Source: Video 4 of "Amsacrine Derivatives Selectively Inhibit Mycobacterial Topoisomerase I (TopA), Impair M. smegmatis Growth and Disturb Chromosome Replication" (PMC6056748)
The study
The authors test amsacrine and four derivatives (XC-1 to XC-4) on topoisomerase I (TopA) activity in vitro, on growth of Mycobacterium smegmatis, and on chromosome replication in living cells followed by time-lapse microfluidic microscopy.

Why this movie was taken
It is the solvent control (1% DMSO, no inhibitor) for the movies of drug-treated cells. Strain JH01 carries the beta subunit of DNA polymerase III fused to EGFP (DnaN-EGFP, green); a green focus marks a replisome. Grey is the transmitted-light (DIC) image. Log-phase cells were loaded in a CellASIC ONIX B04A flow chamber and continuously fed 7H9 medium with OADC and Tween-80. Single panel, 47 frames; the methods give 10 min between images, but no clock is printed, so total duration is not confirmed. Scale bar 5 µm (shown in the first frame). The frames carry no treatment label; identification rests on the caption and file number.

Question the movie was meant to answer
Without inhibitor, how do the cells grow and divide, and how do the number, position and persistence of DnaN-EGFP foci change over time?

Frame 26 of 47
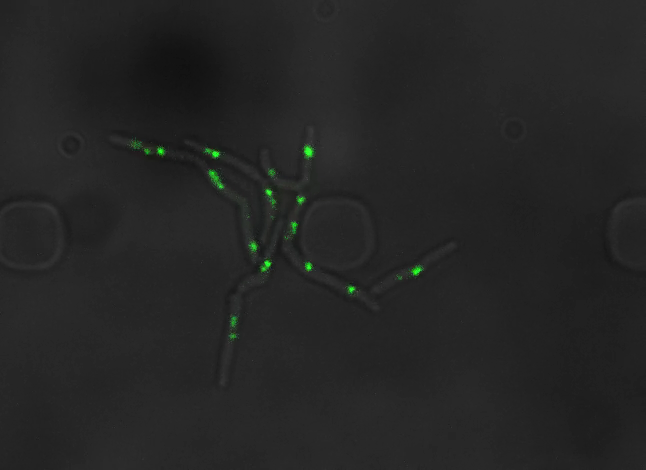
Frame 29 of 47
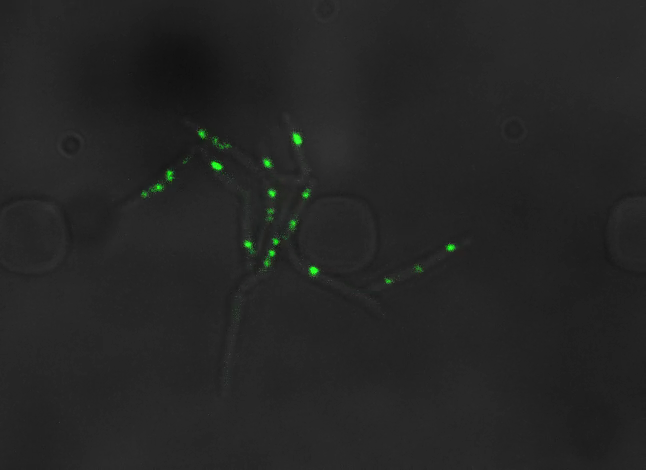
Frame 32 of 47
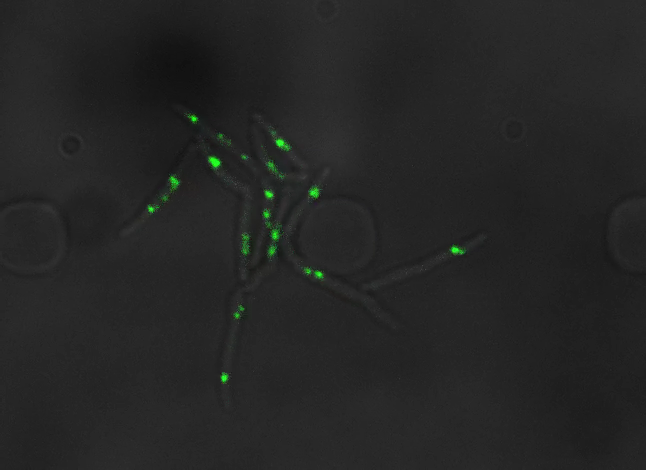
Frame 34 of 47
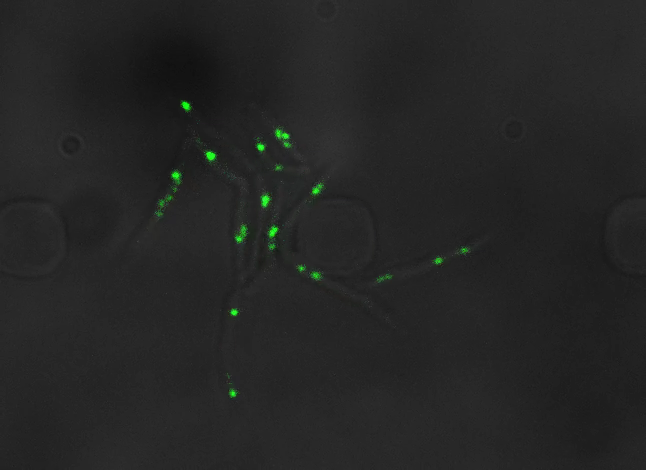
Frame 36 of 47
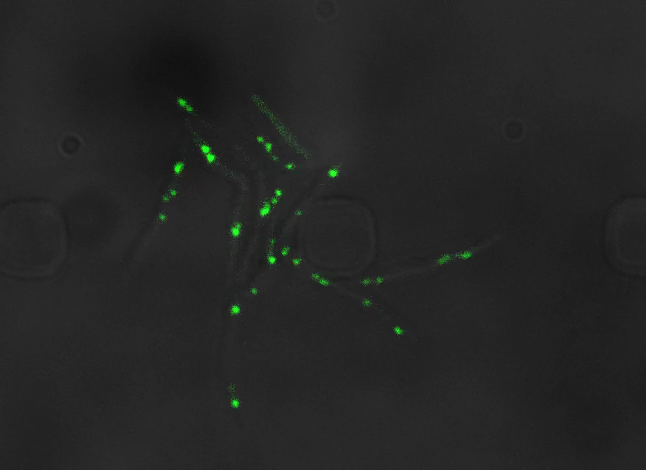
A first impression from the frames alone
One compartment keeps a large DnaN focus and builds up cytoplasmic DnaN while it elongates, with no visible end of round. Frames: a focus is present from frame 24 in every frame shown. It pairs around 36-40, merges into one unusually large spot at 41, and stays there to 47 while haze strengthens around it from about 43. The hazy compartment also seems to lengthen, from roughly 6 to 8 µm between about frames 41 and 47 (rough reading, ends poorly resolved). Completed rounds elsewhere took about 13-16 intervals. Knowledge: clamps released at termination become diffuse, so haze should rise as a focus fades; here the focus does not visibly dim. Inference: total DnaN per cell may be rising in a cell that grows without finishing or restarting, such as a spontaneously stalled fork with filamentation, a clamp cluster not engaged in synthesis, or a second round begun without a visible gap. A drug-free cell with this appearance matters because it is a background rate for replication-defect phenotypes in the treated movies.

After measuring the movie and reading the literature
Untreated cell keeps a bright replication spot
In the drug-free control film, 1 growing mycobacterial cell keeps a bright DNA-replication spot for at least 23 frame intervals (about 230 min if frames are 10 min apart) while its sister's spot disperses after 14, but other long-lasting spots occur in the same film and the cause cannot be told from this marker.

What cannot be tested comes first: the movie has one marker, DnaN, in a clipped overlay, and ends before this cell's fate is known. No polymerase, origin or damage marker exists, so cause stays open.

Mycobacterial cells usually copy the chromosome once per cycle: a DnaN focus appears, may split into a close pair, and disperses. The control movie shows this. In the long inner rod both halves start a focus at frame 24; the lower half is dispersed at 38 and refocused at 39, and the neighbouring outer rod is dispersed at 37-38. Fourteen intervals fits 129±15 min in Fig. S7 at 10 min per frame.

The upper half differs. Its focus is present in 24 of 24 frames to the end. The observation holds for this 1 cell, with corrections. It is not unique in duration: three other focus tracks in the same control movie last 22 frames or more under some settings, with no focus-free frame, though extra foci beside two suggest joined rounds. The focus brightened at frame 36, when it resolved into lobes 0.6-0.9 µm apart, not on merging at 41; the rise was local, since the next five foci hardly changed. Late haze is also local, 10-12 units against 1-2 in a replicating neighbour, but part of the haze at 37-38 is field-wide and the trend within 41-47 is not significant (p=0.052).

The cell is not filamenting. It separates from its sister at about 41-43, grows at the hinge pole at 2.05 µm/h and ends at 8.1 µm beside a 7.9 µm sister. Signal per length is similar before 36 and from 41, so rising total mostly follows growth (inference).

Two readings are close. A second round without a visible gap (45%) fits the step about 120 min after initiation and a growth rate like that of published multifork cells (2.0 µm/h; 11% of cells; PMC5338351). One long round or retained clamp (40%) fits the single compact focus and the absence of a distinct near-polar focus.

The source paper does not discuss this cell. It lies beyond the DMSO whisker near 170 min for canonical cells, but the undepleted reference strain has about a quarter of lifetimes above 210 min, and all three treated movies contain tracks of 23-26 frames. This is a further, censored case of known cell-to-cell variation. What is left is a bright compact focus with haze in one JH01 control cell, and a caution against judging treated cells singly.

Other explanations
1) One long round, or clamps retained on DNA after synthesis: 40%. For: a single compact mid-cell focus to 47, close lobes as in an ordinary replisome pair, no distinct new focus. Against: signal rises at 36 and shows no late decline; long foci elsewhere in this movie look like overlapping rounds.
2) Stall with filamentation or damage response: 5%. Against: length equals sister's (8.1 versus 7.9 µm), normal growth, separation at the elbow at about 41-43.
3) Display, focus or overlap artefact for the combined picture: 10%. Field-wide change at 37-38, saturated cores, lost faint signal (L total 15.7k focused, 8.5k dispersed), O's focus over the pole side. Against: elbow-side haze is local, one rod in DIC.
The starting claim that haze should rise only as a focus fades is too strict: focus plus weaker haze occurs in other rods. A cell growing with a constant total per µm and a loaded focus can also accumulate free DnaN (inference).

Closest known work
Nearest: PMC5338351 (opened in passages): M. smegmatis multifork replication, 11% of 417 DnaN-mCherry/ParB-mNeon cells; the new focus appears before the old disappears; 2.0 µm/h; clamp outlasts polymerase by up to 10 min. Same: no focus-free gap, growth rate. Differs: new focus at a segregated, near-polar origin; no single compact focus with haze in the passages read.
PMC6056748 (source, opened): Fig. S8D long lifetimes in reference strain.
PMC6761567 (opened in passages): untreated C 119±16 min, 10-15% multifork; novobiocin lengthens C and stalls replisomes; differs by being drug-induced.
PMC5871693 (opened in passages): review; reinitiation before division is ordinary heterogeneity.
PMC4337567 (JH01 source paper): not available.
Left as new: one JH01 control cell with a compact, locally brightening focus plus haze.

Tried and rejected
Uniqueness by duration: dropped; my first claim of 'longest track' fails under other thresholds and link distances. Filamentation: length equals the sister's. Lasting rise in DnaN per length: not supported. Haze trend within 41-47: not significant. Merging at 41 as cause of the large focus: signal was up at 36. Field-wide brightening as cause of the step: next five foci rose only from 10.2k to 10.8k. Overlapping rod as source of elbow-side haze: not seen. Focus-plus-haze in drug movies: inconclusive. Some hand-placed haze bands (frames 14, 18, one at 38) failed near zero and are not used.

